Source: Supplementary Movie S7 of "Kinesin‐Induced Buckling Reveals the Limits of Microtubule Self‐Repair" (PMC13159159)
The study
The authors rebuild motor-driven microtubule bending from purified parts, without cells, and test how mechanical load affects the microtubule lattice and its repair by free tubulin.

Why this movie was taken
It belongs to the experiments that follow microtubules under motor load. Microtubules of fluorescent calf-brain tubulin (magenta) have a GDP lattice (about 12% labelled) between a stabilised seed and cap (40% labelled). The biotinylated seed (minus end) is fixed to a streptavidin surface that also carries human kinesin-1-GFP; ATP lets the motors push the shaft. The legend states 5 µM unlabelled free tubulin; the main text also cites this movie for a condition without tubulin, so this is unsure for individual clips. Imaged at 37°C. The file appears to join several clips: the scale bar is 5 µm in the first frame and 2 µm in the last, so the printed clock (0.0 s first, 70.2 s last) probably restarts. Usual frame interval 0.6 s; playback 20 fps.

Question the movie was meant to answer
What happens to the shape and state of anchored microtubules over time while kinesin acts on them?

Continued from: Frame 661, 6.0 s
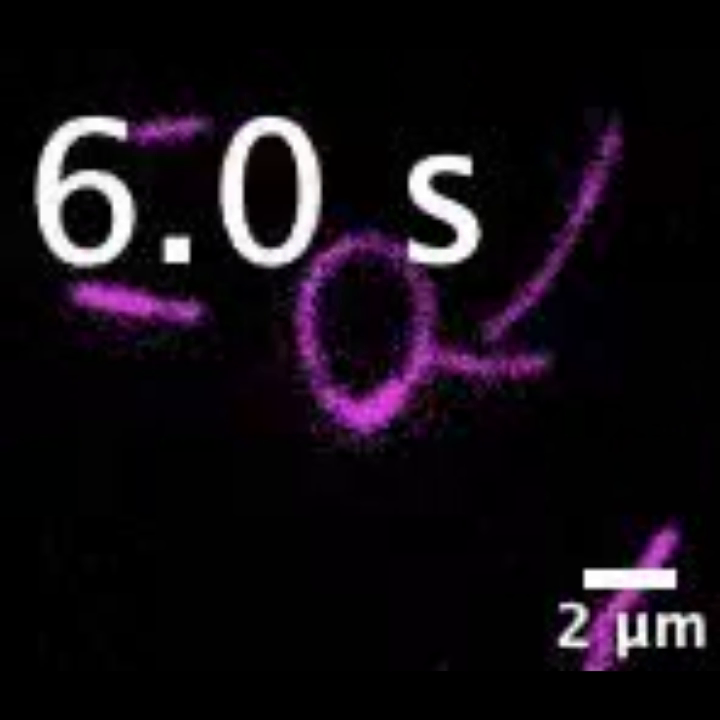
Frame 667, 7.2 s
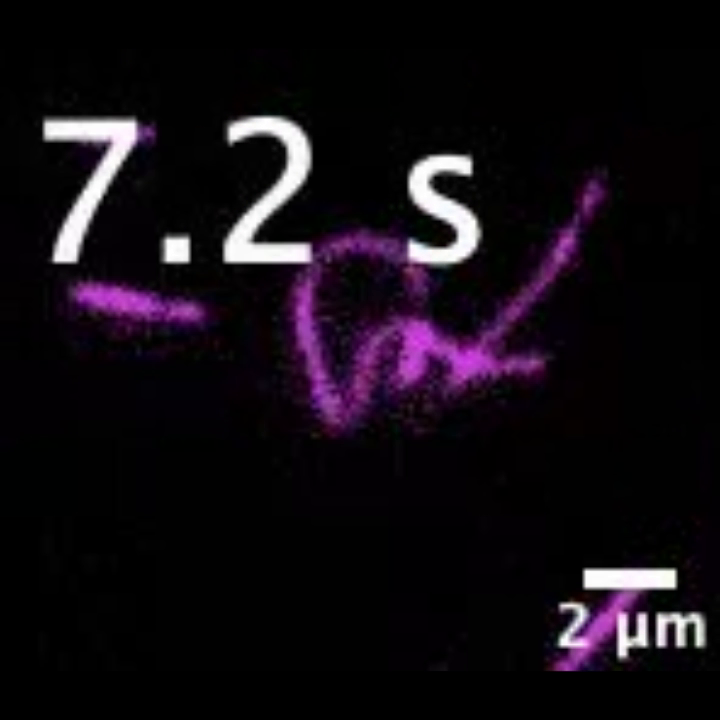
Kinesins have turned stored bending into a much sharper fold in this microtubule. The probable cap travels about 1.5 µm up the ring's near side in 1.2 s, close to the free neighbours' speed. This uncovers the lower corner, where the returning shaft makes a V too tight to resolve, then rises into a small arch of roughly 0.4 µm radius on its way to the anchored arm. The sharp turn I proposed is therefore probably real and looks continuous, although a crack or two abutting ends would look the same.

The arch suggests that shaft is being pushed from the corner toward the fixed arm, buckling this short stretch. Ahead of the cap, the ring's near side has faded, consistent with the dim link reappearing, shaft lifting or a new break.

The curved neighbour reaches the anchored arm by 6.3 s and keeps gliding at about 1.2 µm/s. Its overlap brightens the junction, and it may add load, but the arm's outer tip holds. The remnant is unchanged.

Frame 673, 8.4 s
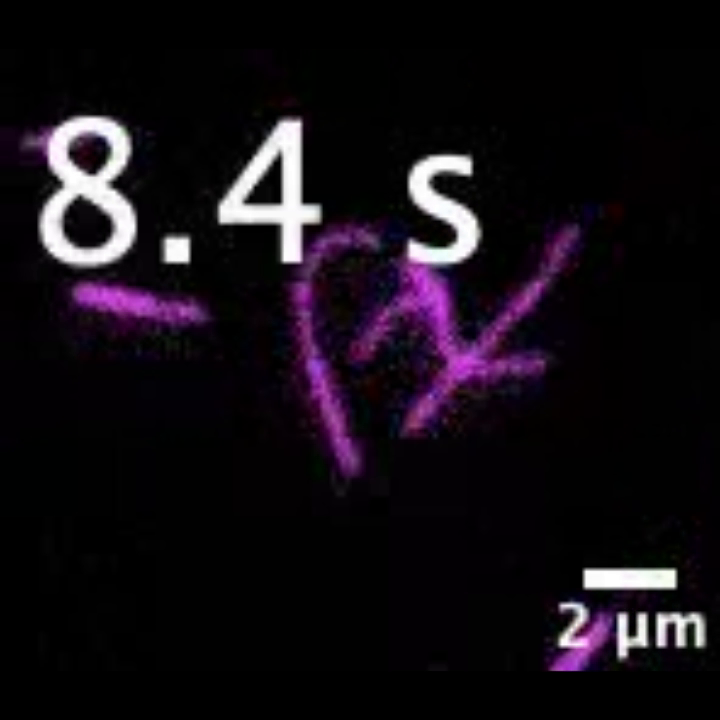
The kinesin-driven microtubule breaks at its sharpest fold. By 7.5 s the V at the ring's base has separated, and the gap widens to about 1.5 µm at 7.8 s and 2.6 µm at 8.4 s, so overlap can no longer hide it. The severed lattice may have failed at the fold, where strain was highest, although a crack or a complete break may already have been present in the V at 7.2 s.

The freed shaft's new minus end glides straight ahead at about 0.8–0.9 µm/s, so its arm is no longer compressed against the anchor. Behind it, the probable cap appears to follow around the ring across a similar dark gap, though it overlaps the remnant.

The anchored remnant's broken plus end swings upward as its leg straightens, suggesting elastic recoil, but motors still fold it near the cap. It stays roughly 4 µm long, with no clear rapid loss yet. The crossing neighbour glides on, and the seed-like remnant is unchanged.

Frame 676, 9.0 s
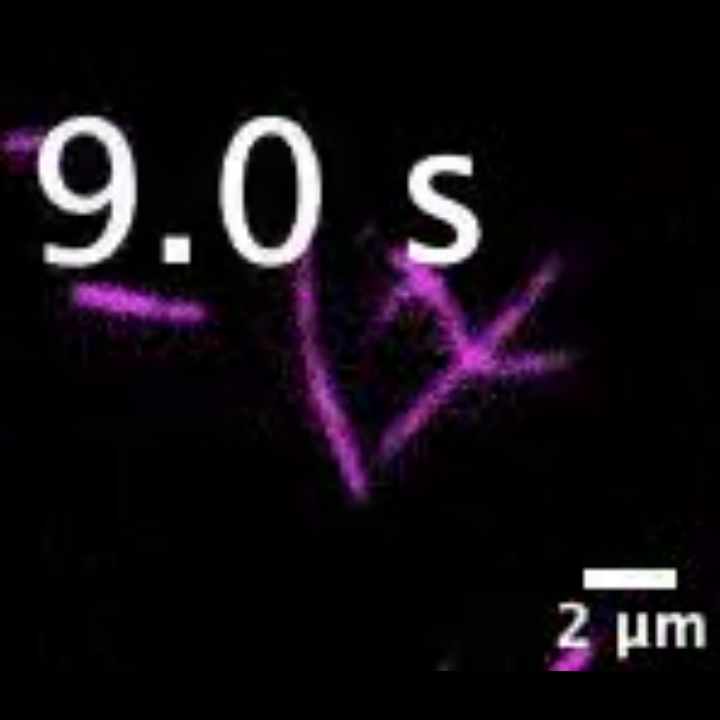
The freed shaft springs straight while kinesins carry it away, so its large bend was mostly stored elastic energy. At 8.4 s its trailing end still hooks over in an arch; by 8.7 s that end points along the shaft. The arch vanishes too fast for gliding at about 1.1 µm/s to have pulled it through, and the shaft stays roughly 6 µm long, so recoil explains it better than depolymerisation. A small loss at the dim tip remains possible.

The anchored remnant may now be slipping. Its outer tip, fixed until now, creeps about 0.6 µm outward in 0.6 s, close to gliding speed, as expected if motors pull it minus end first after its seed lets go. Straightening of a lifted tip could look similar. Its broken plus-end leg fades and shortens, from being drawn along, losing tubulin or lifting; I cannot separate these.

The crossing neighbour glides on, and the seed-like remnant is unchanged.

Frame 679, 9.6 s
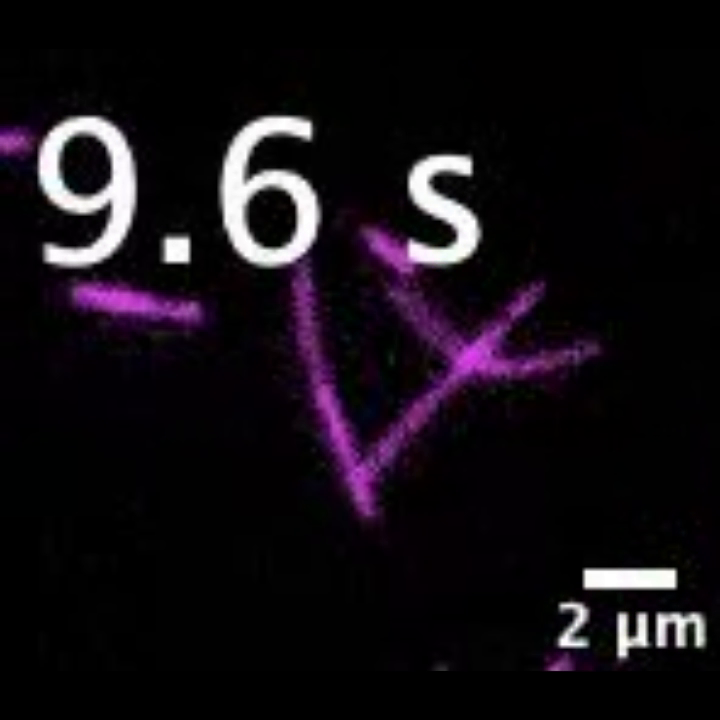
The severed plus-end part of the remnant unfolds once the probable cap moves off it. At 9.0 s this part still hooks back beside the cap; by 9.6 s the hook has gone and the dim shaft runs nearly straight up behind it. Elastic recoil probably contributes, although gliding, lifting or some tubulin loss could also remove the hook.

The remnant's outer tip advances another 0.6 µm, about 1 µm/s, and its corner becomes rounder. This second step at gliding speed strengthens the case that the seed has released and kinesins now carry the remnant minus end first.

The cap glides away at a similar speed, brighter than the shaft it uncovers, as expected from its heavier labelling. It is not in line with the freed shaft, so the two look like separate pieces, but the clock hides part of the space between them.

The crossing neighbour reaches the freed shaft without visibly deflecting it. The seed-like remnant is unchanged.

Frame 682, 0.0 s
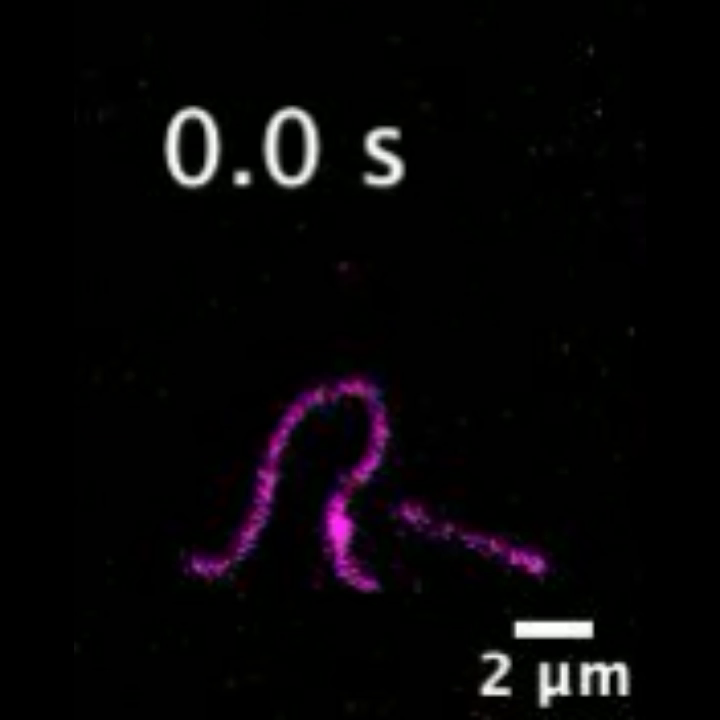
The clock restarts on another field, so the slipping remnant of the last clip cannot be followed further. Here kinesins have probably already buckled a microtubule of about 13 µm into a hairpin. Its tightest shoulder has a radius of roughly 0.8–1 µm, with opposite bends on both sides and a hooked outer end. Such alternating curvature fits motors compressing the shaft against an anchor while holding it at several points. The tubulin signal looks continuous, so no break is visible.

A bright stretch of about 1.2 µm lies in one arm, with some 1.5–2 µm of dimmer shaft beyond it. It may be the anchored seed, with the extra shaft grown from its minus end or belonging to a second filament, but a cap or simple overlap would also fit. Which part stays put in later frames should identify the anchor.

A separate neighbour, about 4 µm long, is nearly straight, as expected if it carries little compression; it could be a free microtubule or a fragment.

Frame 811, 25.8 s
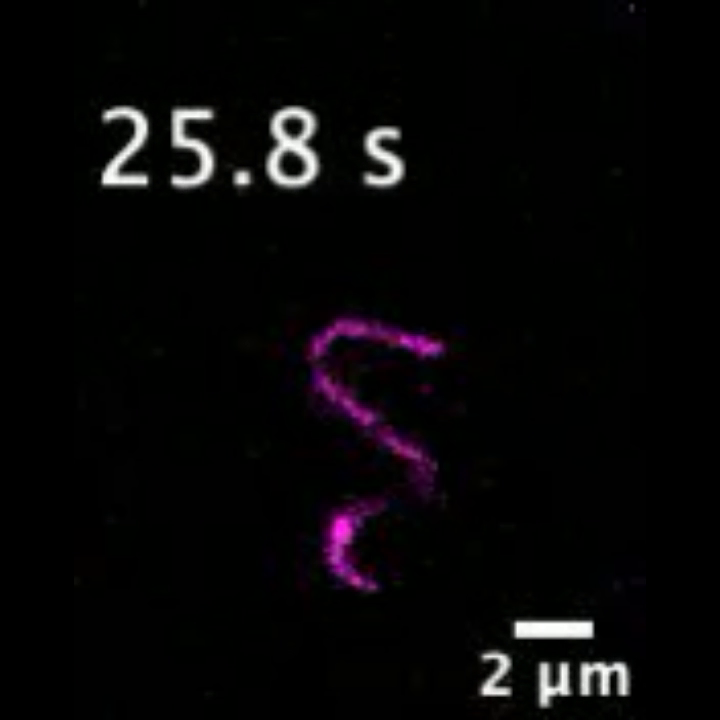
Kinesins repeatedly buckle, release and rebuckle this microtubule, with no definite break. The bright stretch stays in place while the rest moves, so it is probably the anchored seed. The dim 1.5–2 µm tail also holds, consistent with a minus-end extension that motors would stretch rather than compress.

The longer arm loops by 4.2 s, reopens into an S by 8.7 s, refolds, and swings out into a long arm by 21.6 s before bending again by 25.8 s. Motors probably let go in turn, releasing elastic energy.

At 17.4 s much of the shaft is missing, but about 10–11 µm is visible again at 21.6 s, close to the earlier length. Such fast recovery fits lifted shaft settling back; unlabelled tubulin could not restore the signal. The faint gap near the seed at 25.8 s may likewise be lifted shaft, though a break remains possible.

The straight neighbour glides across the loop at about 1.1 µm/s, so it is unanchored. The crossing may disturb the loop.

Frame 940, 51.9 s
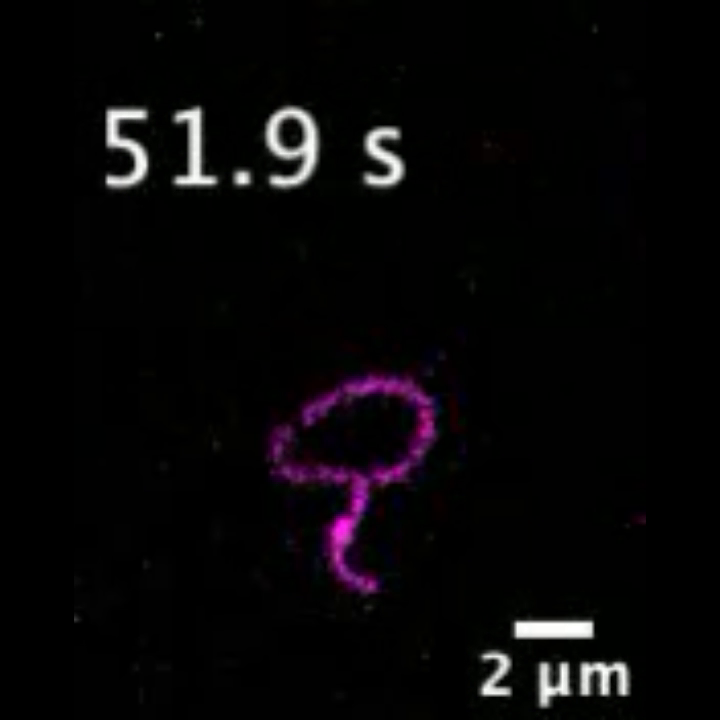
The anchored microtubule goes through further cycles of buckling and release, with no lasting loss of shaft. It forms a self-crossing loop about 1 µm in radius at 30.3 s, opens, and is pushed into tight waves beside the seed by 38.7 s. By 43.2 s it has collapsed into overlapping folds, and by 51.9 s it has spread into a ring about 4 µm wide. Kinesins probably grip and release different stretches, while elastic recoil reopens the folds.

The shaft beyond the seed measures about 10–11 µm in its clearest views, and the seed and its tail hold, so steady depolymerisation is unlikely. The unbroken shaft at 30.3 s supports lifting as the cause of the gap at 25.8 s. A wider gap beside the seed at 47.4 s has likewise filled by 51.9 s, probably as lifted shaft settled, although a fragment abutting the stub remains possible. Unlabelled tubulin could not restore this signal. A new, narrow gap in the ring may be another lift or a break.

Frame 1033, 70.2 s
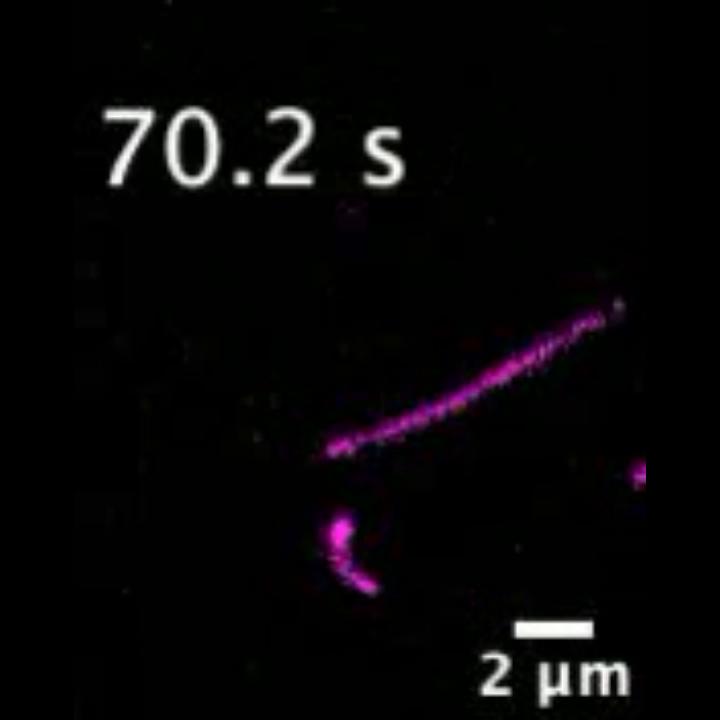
Kinesins buckle this microtubule once more, and it finally breaks at a sharp bend near the seed. The shaft is an unbroken S at 54.6 s, so the gap at 51.9 s was probably lifted shaft. It then crosses itself and closes into a loop about 1.7 µm in radius by 61.2 s. The loop reopens into a hairpin by 63.0 s, when the whole shaft is still continuous and free of overlap but turns sharply about 3 µm from the seed, near where the authors placed an arrow at 62.7 s. By 63.6 s the shaft below that corner has straightened, and by 63.9 s a clear gap separates it from the rest. High curvature therefore probably set the failure site, with repeated bending or a pre-existing defect as possible contributors.

The freed shaft, about 8–9 µm, glides with its new minus end leading at roughly 1 µm/s and shows no evident shortening. Its rear hook is drawn through the corner and is nearly straight by 70.2 s, so the bends were mostly elastic.

The stub's extra shaft shrinks steadily toward the seed, about 1.6 µm lost by 67.2 s, or 0.5 µm/s, as expected of an uncapped GDP plus end depolymerising. No regrowth is visible. The seed and its tail persist, so the tail may be stabilised, perhaps by a cap at its brighter tip.

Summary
Surface-held kinesin-1 uses ATP to push microtubules minus end first. A fixed seed blocks this motion, so the shaft is compressed and buckles; free microtubules glide away, mostly straight. The four clips show different fields, and the clock restarts in each.

In the first clip, a hairpin reverses into an S and breaks at two sharp corners between 15.0 and 15.9 s; one fragment shrinks away by 23.1 s. In the second, an anchored shaft coils up to 6–7 µm wide. Its innermost ring opens by 52.2 s, probably by breaking, and the tight loop beside the seed breaks between 64.8 and 65.4 s. The remnant swivels, separates from its seed by 105.0 s and disappears by 111.3 s. In the third, a loop closes into a ring, sharpens into a V at 7.2 s and is separated by 7.5 s. The freed part straightens by 8.7 s, and the anchor then probably slips. In the fourth, buckling and release recur for about a minute before the shaft breaks at a sharp bend between 63.0 and 63.9 s.

Freed shafts straighten as they glide, so most of the bending was elastic. Gliding is about 0.6 µm/s in the second clip and about 1 µm/s in the others.

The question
The movie answers this partly. It clearly shows the shape changes: hairpins, S-bends, self-crossing loops and rings form, open and re-form under kinesin load. It also shows the eventual outcome, since the followed anchored microtubule in each clip ends up severed (by 15.9, 65.4, 7.5 and 63.9 s), leaving a remnant while the freed shaft glides off. The 4.2, 9.0 and 70.2 s frames shown here illustrate the loop, the separated pieces and the straightened shaft beside its stub. In other work, capped GDP microtubules gliding on kinesin-1 also broke and disassembled within minutes, sometimes after bending (PMC7611741).

The state of the lattice before breakage is not resolved. Loss of a few dimers and incorporation of unlabelled tubulin are invisible here, gaps often come from shaft lifting out of focus, and the tubulin condition is uncertain. Repair can be neither shown nor excluded.

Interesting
1. Visible failures lie beside the seed or at sharp bends, while most broader loops, and a free neighbour bent to about 1 µm radius, survive. The ring that opens in the second clip, about 1.2 µm in radius, had persisted for over 40 s, so time under load may matter too. Local curvature, the seed–shaft junction or a pre-existing defect could decide where breakage occurs. Moderately sure. Test: map curvature and its duration against break position at higher frame rates, varying seed attachment and motor density.

2. Broken pieces differ in stability. Uncapped pieces shrink away in the first and second clips, and stub shaft on the plus-end side shrinks at about 0.5 µm/s in the fourth, whereas the fourth clip's freed shaft, with a new minus end, keeps its length. The second clip's remnant nevertheless lasted almost 40 s. End polarity, loss of the cap or bound motors could set stability. Moderately sure, as lifting could contribute. Test: laser-cut polarity-marked microtubules with varied kinesin and tubulin.

3. In the third clip, the probable cap follows its shaft across a dark gap of about 0.5 µm. This could be an intact unlabelled link, perhaps newly incorporated tubulin, or two separate pieces. Low confidence. Test: label-free interference imaging, or free tubulin of a second colour.

